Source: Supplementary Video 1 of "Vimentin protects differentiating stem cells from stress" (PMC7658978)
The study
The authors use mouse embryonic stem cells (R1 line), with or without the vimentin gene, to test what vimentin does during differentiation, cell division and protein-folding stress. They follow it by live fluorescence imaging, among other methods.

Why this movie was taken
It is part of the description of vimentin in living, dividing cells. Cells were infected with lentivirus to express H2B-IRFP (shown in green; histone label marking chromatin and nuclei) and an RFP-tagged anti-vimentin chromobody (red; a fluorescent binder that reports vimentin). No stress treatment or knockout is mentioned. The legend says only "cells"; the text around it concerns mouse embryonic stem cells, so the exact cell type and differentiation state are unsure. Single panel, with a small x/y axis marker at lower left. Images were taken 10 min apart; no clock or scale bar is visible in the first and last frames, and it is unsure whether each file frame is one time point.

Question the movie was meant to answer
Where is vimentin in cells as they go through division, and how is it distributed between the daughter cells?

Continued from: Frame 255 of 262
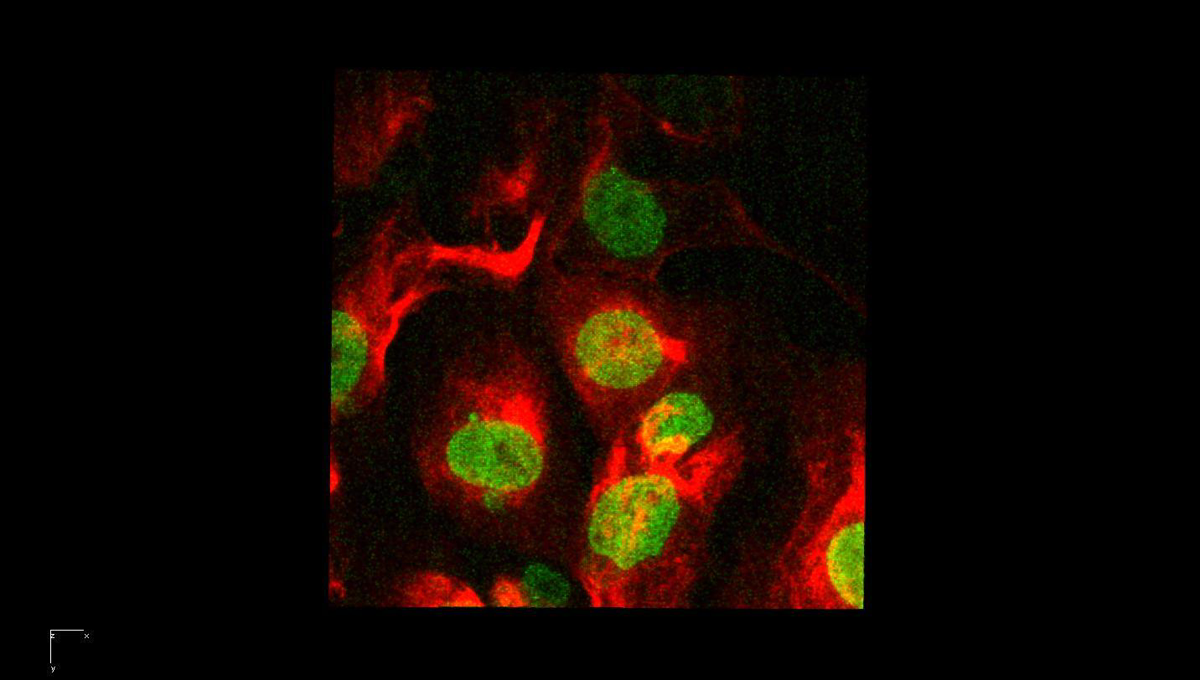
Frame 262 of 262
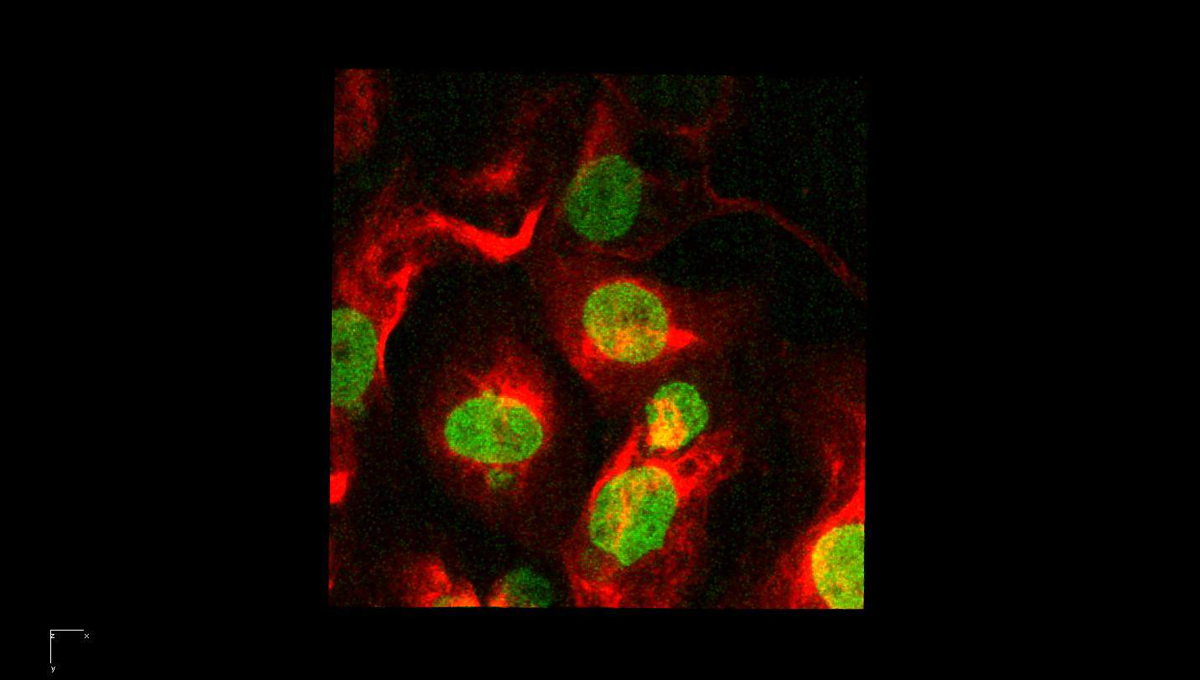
No cell divides, and the movie ends with interphase cells still remodelling the vimentin they inherited. The left-edge cell's nucleus moves back into view toward its edge cable, which persists and tapers into a smooth line beside it. The long cable's base broadens into looser strands while its hooked far end stays dense, so its filaments probably spread out near the returning body while the tip remains held.

The uppermost right nucleus becomes rounder as its narrow extension widens, so the stretching I proposed was temporary. In the last image, the thin vimentin line on that cell's far side suddenly brightens and bends, probably as a margin releases and gathers existing filaments; this is too quick for synthesis. The upper right daughter's crescent compacts into a patch over its nucleus.

Overall, the divisions that could be followed shared vimentin unequally, but inheritance does not fix a cell's vimentin level. The vimentin-poor central sister, now beside the upper right daughter, has about as much signal around its nucleus as its vimentin-rich sister, and the left-edge cell, the poorer daughter of the first division, carries dense cables. The uppermost right cell, also a vimentin-poor daughter, has stayed comparatively dim, so catching up is not universal.

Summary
Vimentin filaments form a flexible network that these cells gather beside the nucleus, reorganise at mitosis and rebuild afterwards. Times assume one frame per 10-min time point. At the start, most cells held vimentin densest on one side of an H2B-marked interphase nucleus. By frame 34 (about 5.5 h) a rounded mitotic cell had vimentin along its edge and in a cap on one side, with little around the chromosomes. Three divisions were complete by frame 67 (11 h), a fourth by frame 92 (15 h) and a fifth by frame 129 (21 h); each appeared to leave one daughter with more vimentin. Daughters then regathered vimentin beside the nucleus, often away from the sister (frame 106, 17.5 h). A sixth mitosis (frame 202, 33.5 h) left the field, and a small nucleus that re-entered is probably one of its daughters. From about frame 129 to 262 (43.5 h), interphase cells mainly remodelled vimentin: bundles formed along concave or retracting margins and often dispersed as cells spread. Phosphorylation, motors and tension probably drive these changes, but none was measured.

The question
The movie answers this partly. In mitosis, vimentin lies at the cell edge or along the flanks, usually denser on one side, and is sparse around the chromosomes (frames 34, 83 and 106). The five divisions followed appear unequal (frames 67, 92 and 129), but mostly by degree: soon after division the richer sister had about 1.5, 1.3, 1.6 and 1.2 times the signal in the first four, while the fifth looked more extreme but was partly hidden by the field boundary. Pre-mitotic position did not always predict the richer daughter: in the second division the brightest cap at chromosome condensation lay on the poorer daughter's side. Sisters inherit one chromobody pool, which argues against different infection levels, and in the study's vimentin-knockout movie the chromobody is diffuse, without filaments, in both daughters; focal plane, cell size and unbound chromobody could still distort the comparison. In another cell line, wild-type vimentin was shared almost evenly (PMC6744490), so the inequality may depend on cell type or on bundling. Five divisions and uncertain cell identity prevent a general rule, and the movie does not show whether unequal sharing affects fate or stress resistance.

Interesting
1. Unequal inheritance is reversible in some cells. The vimentin-poor central sister, followed without a break, had about two-thirds of its sister's near-nuclear signal at frame 76, half at 96, and matched it by 256; a vimentin-poor lower-edge daughter gained a patch by 144, dense by 178. The uppermost right cell, also a poor daughter, stayed dim. Field-wide chromobody signal roughly doubled, so this could reflect vimentin synthesis, gathering of dispersed filaments or rising chromobody. I am fairly sure of the gain, not its source. Tagging endogenous vimentin, photoconverting it and measuring whole-cell volumes would separate these.

2. Edge tension may bundle vimentin. Cables appeared along concave margins within an image or few and dispersed on spreading (frames 178–192 and 247–255). I am fairly sure of the association, but not the cause. Laser-cutting edges, inhibiting myosin and imaging actin alongside vimentin would test it.

3. Vimentin may cage inclusions or DNA-containing bodies. It nearly ringed vacuole-like spaces (frames 186–219), which vanished by 223 as a small H2B-positive body appeared at the same nuclear edge; larger dim H2B-positive bodies persisted beside two nuclei, one after a division with apparently lagging chromatin (frames 92–106). I have low confidence in caging or micronuclei. Z-stacks with DNA, lamin, lysosome and aggregate markers, compared with vimentin-knockout cells, would help.

